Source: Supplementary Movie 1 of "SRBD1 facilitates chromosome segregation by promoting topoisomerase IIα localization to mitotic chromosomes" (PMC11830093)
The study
The authors tag both copies of SRBD1 in human HCT116 colon carcinoma cells with mAID-mClover, so that the drug 5-Ph-IAA makes the cells rapidly degrade the protein. They film living cells to test whether and when SRBD1 matters for cell division.

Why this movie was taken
It is the solvent-treated comparison for the degradation movies. The cells are degron clone 1, held in G2 phase with the CDK1 inhibitor Ro-3306 for 16 h, given DMSO only (no 5-Ph-IAA, so SRBD1 is not degraded) for 1 h, then washed and released into mitosis immediately before imaging. Red is histone H2B-mCherry, which marks chromatin; no other marker is described for this movie. Single panel, spinning-disk confocal, 60x oil objective. The methods give 12 to 16 z-planes 1 µm apart, every 2 min for synchronized cells; how the planes were combined is not stated. No clock or scale bar is visible in the frames supplied, and the file may repeat frames.

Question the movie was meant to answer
How do the shape, position and arrangement of the chromatin change over time after release when SRBD1 is present?

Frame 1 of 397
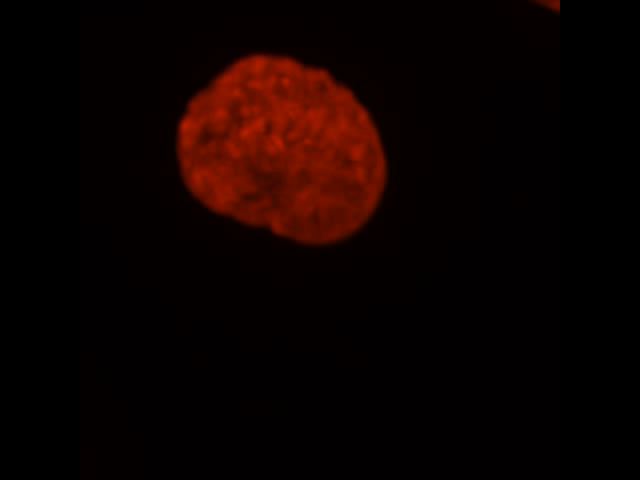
This HCT116 cell is poised at the G2/M boundary, its genome replicated but not yet packed into separate chromosomes. Ro-3306 held it there by blocking CDK1, the kinase that, with cyclin B, normally drives chromosome condensation, nuclear envelope breakdown and spindle assembly. Such a block lets cyclin B build up, so washout typically sends cells into mitosis within minutes. Condensin and topoisomerase II then compact and untangle the sister chromatids while cohesin holds them together, until the spindle aligns them and separase lets them part.

H2B-mCherry reports only the chromatin; the envelope, spindle and cell edge are unlabelled. The chromatin still fills one large, sharply bounded, shallowly indented nucleus, which implies that the envelope is intact. Its texture is a fine mosaic of denser clumps and paler zones, some of the latter probably nucleoli, and no individual chromosome threads can be resolved. That fits G2, although the graininess could include the very start of prophase condensation.

Because SRBD1 has not been degraded, this cell sets the baseline: how promptly chromatin condenses, whether chromosomes gather into a tight plate, and whether sisters separate cleanly. Differences after degradation can be judged against it.

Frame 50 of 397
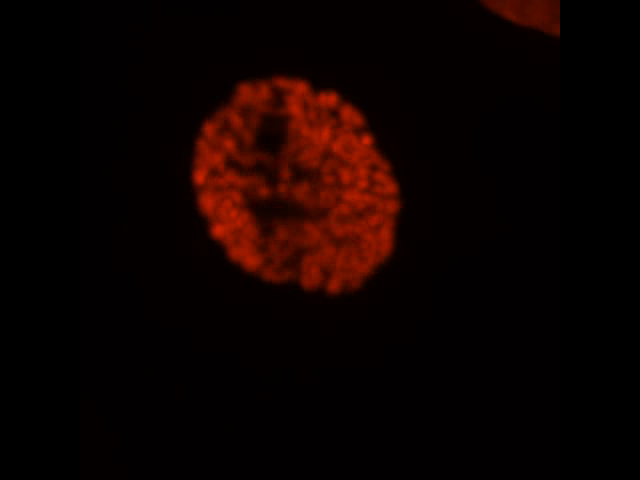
The cell has entered mitosis and is compacting its genome: by now it is in late prophase, perhaps close to nuclear envelope breakdown. The chromatin first coarsened gradually from fine mosaic to distinct clumps, then resolved faster, late in the interval, into short thick threads and beads with clear nucleoplasm between them. With CDK1 released, condensin II probably drives this axial shortening while topoisomerase II untangles neighbouring chromosomes; in other human cells condensin I gains access only after the envelope opens.

The chromosomes still fill a rounded, nucleus-sized territory, now with a knobbly rim, and many lie along its edge. That fits prophase chromosomes still tethered to the lamina, so the envelope is probably intact or only just failing. The large central gaps could be dissolving nucleoli or space vacated by retracting chromatin. The neighbouring nucleus, only partly visible, remains smooth, suggesting that release is not perfectly synchronous. With SRBD1 present, individualisation appears to begin readily.

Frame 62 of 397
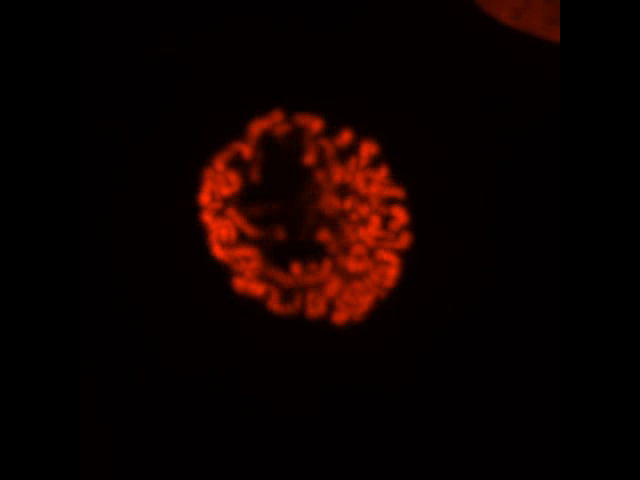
The cell is completing prophase: its chromosomes have shortened and thickened into separate curved rods, and H2B-mCherry has brightened along them as the same histones are packed into less volume. The change was progressive, with interior strands first thinning and drawing toward the periphery, then rim chromosomes sharpening into bent rods with gaps between them. Condensin-driven loop compaction probably continues here, while Ki-67, known from other work to coat mitotic chromosomes, may help keep neighbours from sticking.

The emptied interior probably reflects nucleolar disassembly plus chromosomes retracting toward anchorage at the envelope, although a shift in the imaged depth could exaggerate the hollow. The territory has kept its size and rounded outline, so the envelope or its remnants probably still confine the chromosomes, and nothing yet shows spindle microtubules gathering them. The whole chromosome set has moved, while the neighbour, still smooth and interphase-like, has moved much less; cell rounding could explain this. With SRBD1 present, chromosomes individualise well before any alignment.

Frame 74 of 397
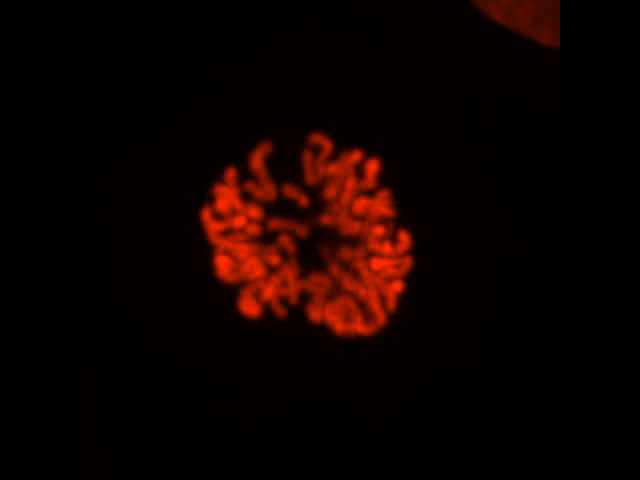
The cell is probably crossing from prophase into prometaphase, with its envelope giving way and its chromosomes coming free of the nuclear periphery. Shortened rods first appeared within the hollow interior while the rim still traced a near-circle. Later in the interval, that outline broke into notches, rim chromosomes turned to point inward or outward, and neighbours drew into clumps. Loss of lamina tethering, followed by the first pulls and pushes of spindle microtubules, would explain this rearrangement, although the envelope and spindle are unseen and a change in imaged depth could account for some of the interior rods.

The rods are also thicker and smoother, consistent with continued compaction, perhaps now helped by condensin I gaining access from the cytoplasm. The chromosome set has barely contracted and no plate has formed, so capture and congression are at most beginning. With SRBD1 present, most chromosomes remain individually traceable as confinement is lost.

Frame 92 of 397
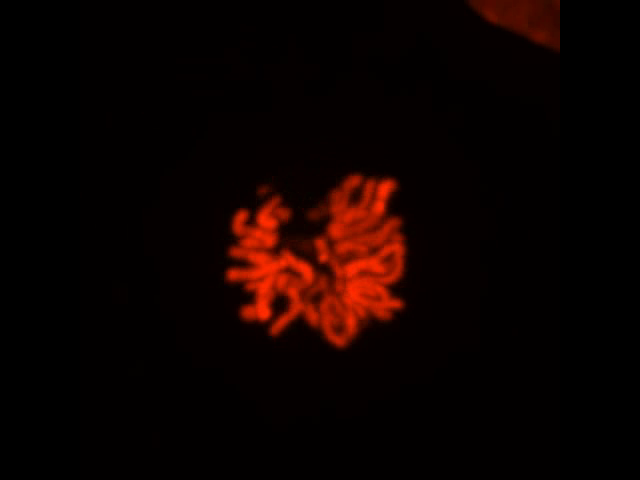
The cell is in prometaphase, its spindle now probably organising the chromosomes. They first drew inward into a ring around a nearly chromatin-free core, then many swung into radial alignment, with straightened rods and hairpins pointing outward. Most recently the ring has opened on one side while chromosomes crowd into its core. In other human cells, a similar ring forms as kinetochores gather around the nascent spindle while chromokinesins such as Kid push the arms outward. That probably explains this rosette, although kinetochores and microtubules are unlabelled.

The opening may mean that chromosomes there are being pulled in, or that the spindle is tilting and the ring is seen obliquely; chromosomes leaving the imaged depth could also contribute. The set has contracted clearly, supporting the earlier inference that the envelope had failed, but no compact plate exists yet. With SRBD1 present, chromosomes turn and move as discrete rods, with no persistent mass of fused chromatin.

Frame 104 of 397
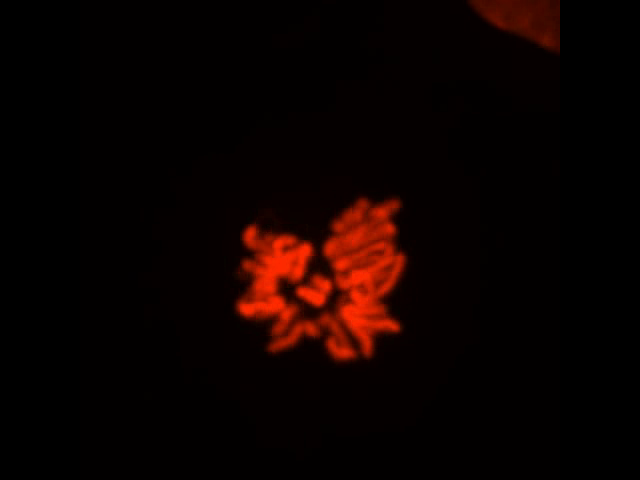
The cell remains in prometaphase, and its chromosomes are still being rearranged, probably around a spindle that has not settled. The rosette has tightened: chromosomes flanking its open side moved inward and the gap narrowed, so that opening looks like a passing rearrangement. On one flank, rods first piled into a bright clump, then became partly distinguishable again, which suggests overlap in depth or crowding at a shared pull rather than fused chromatin.

Most chromosomes have cleared the core, leaving a few short rods there with dark space around them. In other human cells, small chromosomes often sit inside the prometaphase ring while longer arms are pushed outward; these could be such chromosomes, or longer ones seen nearly end-on. Because the file repeats frames, all this probably spans only a couple of real time steps, so the chromosomes are quite mobile. No metaphase plate is evident yet, although a tilted or end-on spindle could disguise early alignment.

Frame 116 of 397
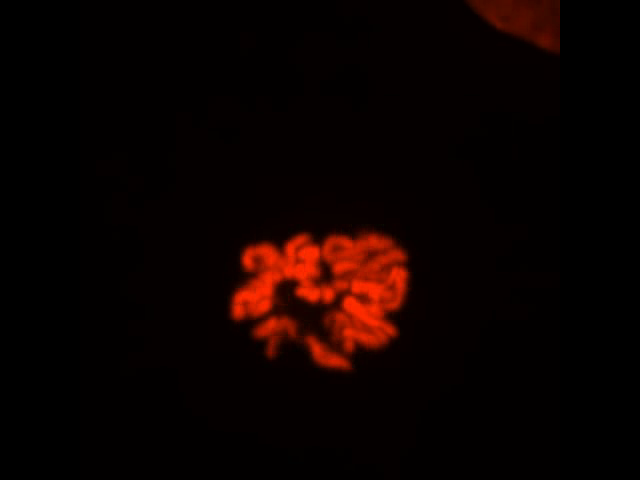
The cell is still in prometaphase, and its chromosomes are drawing in along one axis, probably as kinetochore microtubules pull outlying ones toward a future equator. The lobe that projected farthest retracted over two successive steps, and the cleft beside it closed into a nearly continuous arc, which supports reading that opening as transient. The set is now wider than it is tall, but the other axis has hardly narrowed, so this could be early congression or an unlabelled spindle tilting relative to the imaging plane.

The short chromosomes in the core shifted toward the closing arc, leaving a larger void on the opposite side, where only a few rods remain, separated by gaps. Such a void fits a spindle occupying the centre, with polar ejection forces keeping arms outside. Many arms have curled into hooks and hairpins, as expected if centromeres move while the arms trail. With SRBD1 present, individual rods remain distinguishable despite the crowding, and no plate has formed.

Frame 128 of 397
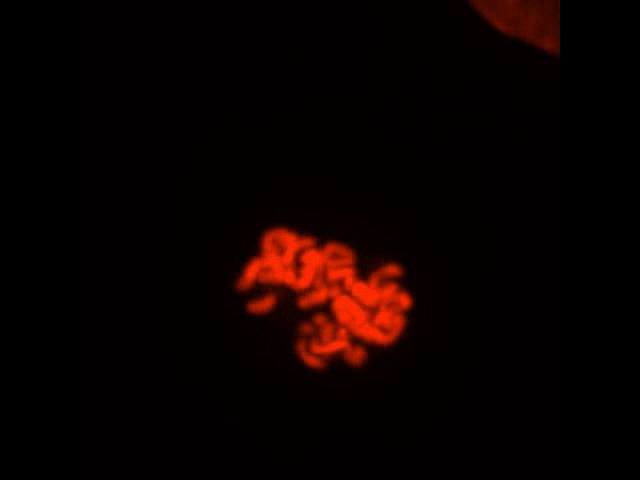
The cell is in mid-prometaphase, and its chromosomes are passing from a ring toward a slanted band, probably the beginning of alignment across a spindle that is still turning. Over two successive steps the ring broke open on its sparse side. Short rods from the core first shifted and joined the thick cluster on one flank, then most chromosomes came to lie along one oblique belt. One separate rod and a small group of rods remain off the belt; they may be chromosomes near a pole awaiting congression, which in other human cells relies on CENP-E and kinetochore microtubules.

Two hooked rods on the sparse side dimmed almost in place before disappearing, and arms on the opposite flank also thinned out. Departure from the imaged depth explains this better than chromatin loss, so spindle tilt may contribute to the apparent belt. With SRBD1 present, the arms still bend and separate individually, but no compact plate exists yet.

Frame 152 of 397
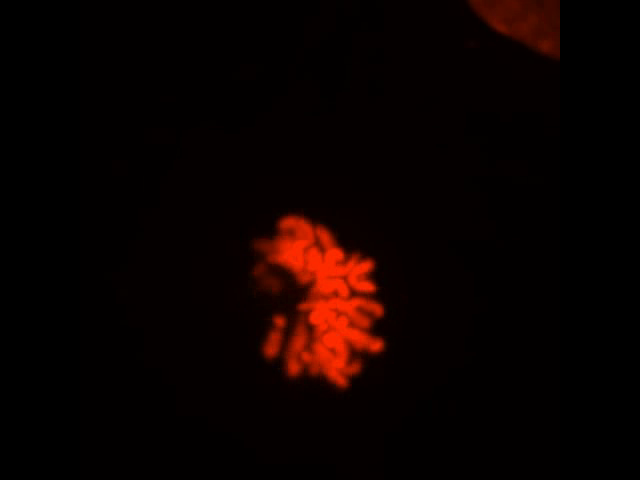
The cell is in late prometaphase, and its chromosomes are now congressing toward an equator on a new axis, probably because the spindle is still rotating. The earlier oblique belt did not simply tighten: it first stretched, then loosened into a broader, rounder array. Only in the last step did it narrow, as its long axis swung by about 25 degrees, completing a turn of roughly 45 degrees over the interval. That weakens my reading of it as the start of a stable plate, and because the narrowing came together with a turn, part of it could be a tilting spindle seen from a new angle.

Many chromosomes now form hairpins or forks whose bends lie in the band and whose arms splay out to one side. That is expected if kinetochore microtubules hold centromeres near the equator while ejection forces push the arms away. Some forks could instead be sister arms separating as arm cohesin is removed, which H2B alone cannot settle.

The small group that lay off the belt has largely joined the band, but a few rods remain on the opposite flank, and one patch has blurred and dimmed, probably by leaving focus. With SRBD1 present, chromosomes gather while their arms stay distinct, but the plate is still ragged.

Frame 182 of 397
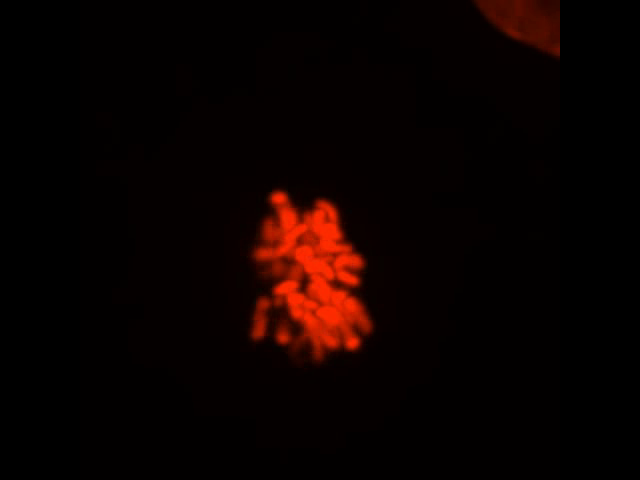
The cell is still in prometaphase, probably because some chromosomes lack stable attachment to both spindle poles. The array has kept the same steep long axis, so the equator may be settling, but it has not narrowed steadily. It bent into a C around the void, pinched to a narrower waist, widened again, and only in the last step partly filled the void. This weakens my reading of progressive congression. Repeated kinetochore capture and release, or a rocking spindle seen at changing depth, could produce such swings.

A short rod beside the void stood briefly apart and then rejoined the main group, as expected of a chromosome being drawn toward the equator, while another rod stayed at the margin throughout. In other human cells, unattached kinetochores hold back APC/C through the spindle checkpoint, so separase stays inhibited. Consistent with this, no sister sets separate here. With SRBD1 present, the rods remain distinct throughout this reshuffling.

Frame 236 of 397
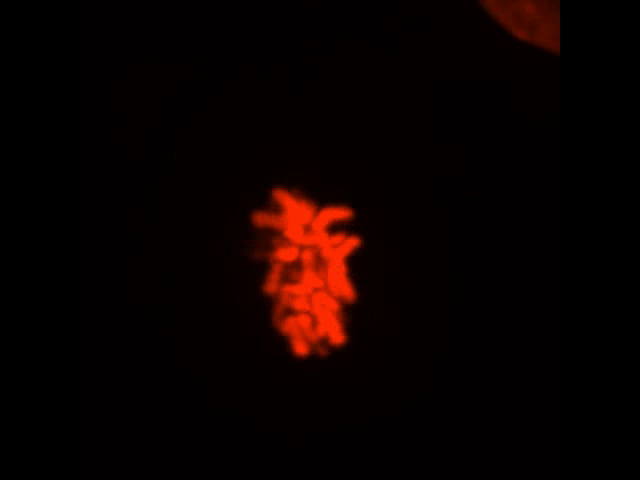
The cell has reached late prometaphase, and most of its chromosomes have now gathered at an equator. Over the first half of the interval, the broad array drew into a slanted central spine with short rods scattered on both flanks, and reached its narrowest about midway. Just before that, a curled chromosome on the flank away from the void stood almost clear of the spine and was back against it one step later, so chromosomes still make brief excursions. The spine then swung a little further, its lower half stayed much narrower than before, and rods on the void side, probably including the one that had stayed at the margin, came to lie alongside it. This revives my reading of progressive congression, probably as kinetochores gain attachments to both poles.

Hairpins and arms protrude from both flanks, as expected if centromeres are held near the equator while arms trail toward either pole. Late in the interval the spine split into two partly separate columns around small gaps, closed up in the next step, and split again at the end. Chromatin still bridged the columns and the split reversed, so a ring-shaped or tilted plate that rocks is likelier than sister separation. With SRBD1 present, alignment is advancing and arms remain resolvable, but the plate is still ragged.

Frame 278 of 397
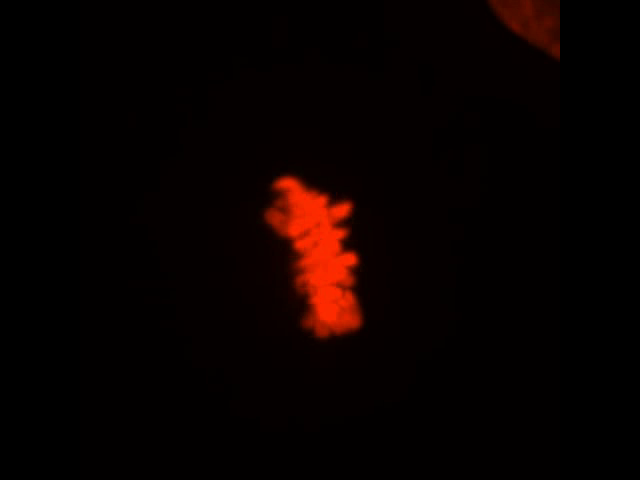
The cell has now built a recognisable metaphase plate, most of its chromosomes probably having kinetochores pulled toward both poles. The two loose columns first merged into one spine, with arms lining up crosswise on one flank. The plate then narrowed over its middle and lower part while keeping nearly its full length, and gaps within it filled. That supports my reading of a ring-shaped or tilted plate rather than sister separation.

One rod stood clearly apart, then only dim signal remained near its place, so it either joined the plate or left focus. Arms still project from both flanks, as expected if balanced kinetochore tension holds centromeres at the equator while polar ejection forces orient the arms. The ends remain splayed, and the plate still tilts slightly, suggesting a mobile spindle.

No sister sets part, consistent with cohesin still holding them. With SRBD1 present, alignment succeeds, although slowly and after much reshuffling.

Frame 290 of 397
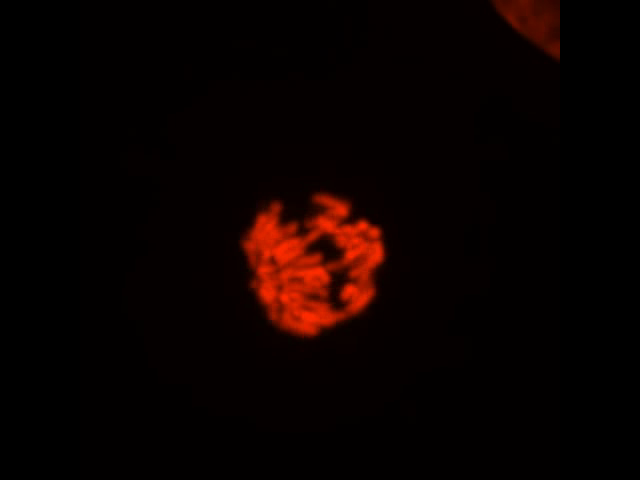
The cell has entered anaphase, with sister chromatids letting go and moving toward opposite poles. Within the first real time step the plate opened into two ragged fronts joined by many crosswise rods; in the next the fronts moved farther apart and a dark gap opened between them. Over these two steps, about 4 min if images are 2 min apart, the chromatin nearly doubled its width across the former plate while shortening along it. Arms on the broader side now lie parallel and point back toward the gap, as expected when shortening kinetochore microtubules pull centromeres first and arms trail.

In other human cells, satisfying the checkpoint lets APC/C-Cdc20 destroy securin and cyclin B, and separase then cleaves the remaining cohesin. That switch-like release would fit this suddenness after the long reshuffling.

Chromatin still spans the gap near both ends and as a thin central strand. These are probably long arms still disengaging, but true bridges cannot yet be excluded. A plate tipping face-on could also look ring-like, but the parallel inward arms favour separation, and other SRBD1-proficient cells filmed in this study pass through the same rounded, ring-like stage as their sisters part. With SRBD1 present, most sisters appear to be parting.

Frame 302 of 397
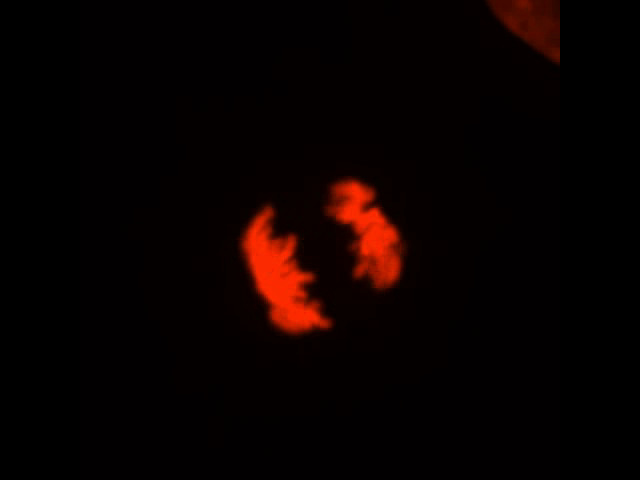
The cell is in anaphase proper, and its sister chromatids have come fully apart into two sets. In the first step, the central strand and the links at both ends of the gap cleared, leaving opposing arms with dark space between them. In the next, both sets thinned along the spindle axis and their arms shortened toward the poles, which rules out a plate tipping face-on and makes those strands long arms that were still disengaging. Topoisomerase II and condensin probably resolved the last entanglements as the spindle pulled, although ultrafine, histone-free bridges would be invisible to H2B.

One set's poleward edge hardly moved while the other set travelled outward. Kinetochore-fibre shortening plus spindle elongation, with some whole-spindle drift, could explain this. The chromatin is also merging into smoother, brighter masses, consistent with late-anaphase compaction and clustering. The sets look unequal, more likely from tilt or depth than missegregation. With SRBD1 present, sisters part without visible bridges or laggards.

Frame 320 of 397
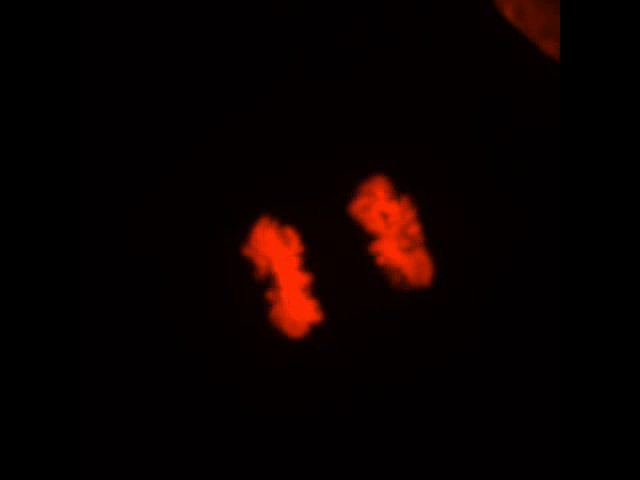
The cell is in late anaphase, and its sister sets are gathering in their trailing arms while the spindle carries them farther apart. Over three real steps, arms reaching into the midzone shortened to stubs and the distance between the sets grew by about a fifth, with no chromatin left across the gap. Because the sets kept parting as whole bodies, spindle elongation (anaphase B) probably contributes; in other human cells, sliding midzone microtubules and cortical dynein drive this. One set again did nearly all of the moving, which could reflect asymmetric pulling or drift.

The set that hardly moved began bowed, its ends trailing toward the midzone; it then straightened, and finally its ends bulged toward the pole. Outlying chromosomes catching up and wrapping around a spindle pole would explain that reversal. Small dark gaps opened in the sister set last, probably a tilted disc or ring seen obliquely rather than decondensation.

The two sets now cover the same area, supporting tilt or depth as the cause of their earlier inequality. With SRBD1 present, segregation still shows no visible bridges or laggards.

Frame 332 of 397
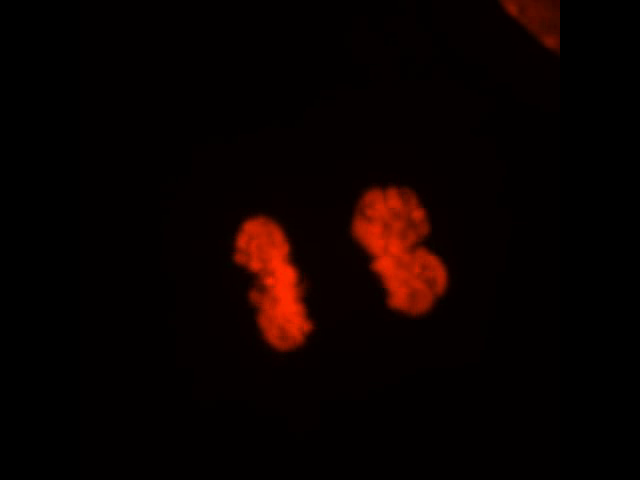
The cell is entering telophase, and its two sister sets are turning into daughter nuclei. Over two real steps their ragged arm tips were absorbed into smooth, rounded outlines, while the chromatin spread over about a quarter more area and H2B-mCherry dimmed and grew mottled, as expected when the same histones spread through more volume. Falling CDK1 activity and phosphatases probably drive this; in other human cells, BAF crosslinks the chromosome surface, membranes seal around it, and resumed import inflates the nucleus. The envelope is unlabelled, so its reformation is inferred.

Both sets are now bilobed, each with a cleft facing away from the midzone. This strengthens my reading that chromatin wraps around a spindle pole, whose centrosome and microtubules probably keep the cleft open. The sets also kept separating, at about the same pace per step as in late anaphase, and the gap between their facing surfaces widened even as the chromatin swelled. Spindle elongation is therefore probably still under way while the nuclei begin to re-form.

One set looks broader and paler, through faster expansion or a more face-on view. With SRBD1 present, both re-form as single masses, without visible bridges or stray fragments.

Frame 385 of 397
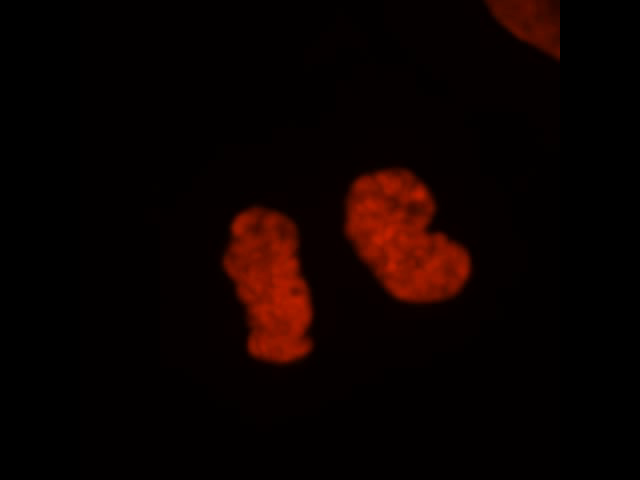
The cell is in late telophase to early G1, and its daughter nuclei are inflating and unpacking their chromatin. Both enlarged as H2B-mCherry dimmed and its coarse mottling became a finer mosaic like the starting nucleus. Most dimming came early, then slowed. Resumed import through new nuclear pores, with loss of mitotic histone marks and condensin, probably drives this; in other cells, lamin import helps smooth the envelope.

The farther-travelled nucleus kept its poleward cleft while its midzone face smoothed into a kidney shape, which fits persistent moulding around a centrosome. Its sister broadened abruptly, lost its clear cleft and later narrowed again, so rolling or a depth change probably exaggerated its apparent growth. Small dark spots late in both could be reforming nucleoli or gaps.

The nuclei hardly moved apart, so spindle elongation has effectively ended; cytokinesis cannot be judged from H2B. With SRBD1 present, division yields two comparable, lobed nuclei without visible bridges or micronuclei.

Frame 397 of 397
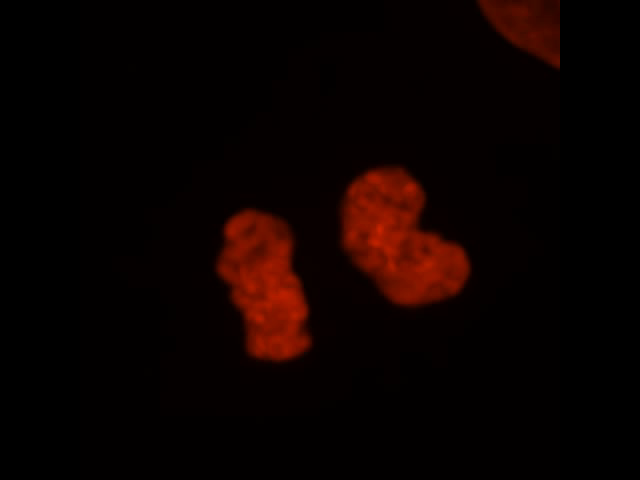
The daughter nuclei have settled into early G1-like form, and little changes over roughly two real steps. Neither nucleus swells or brightens noticeably, so the rapid phase of decondensation appears to be over, with any further import-driven growth too slow to show here. They shift slightly together with the neighbour, so this is probably stage drift, not renewed separation. The kidney-shaped nucleus keeps its poleward cleft, still consistent with moulding around a centrosome.

The internal texture does change: the small dark spot in the other nucleus disappears, while paler patches emerge at one of its ends and near the middle of its sister. Such short-lived spots weaken my nucleolar reading of the earlier ones; the broader patches could be fusing nucleolar precursors, moving chromatin or a small depth change.

With SRBD1 present, this cell individualised its chromosomes, aligned them after long reshuffling and separated sisters without visible bridges, leaving two nuclei with no detectable micronuclei.

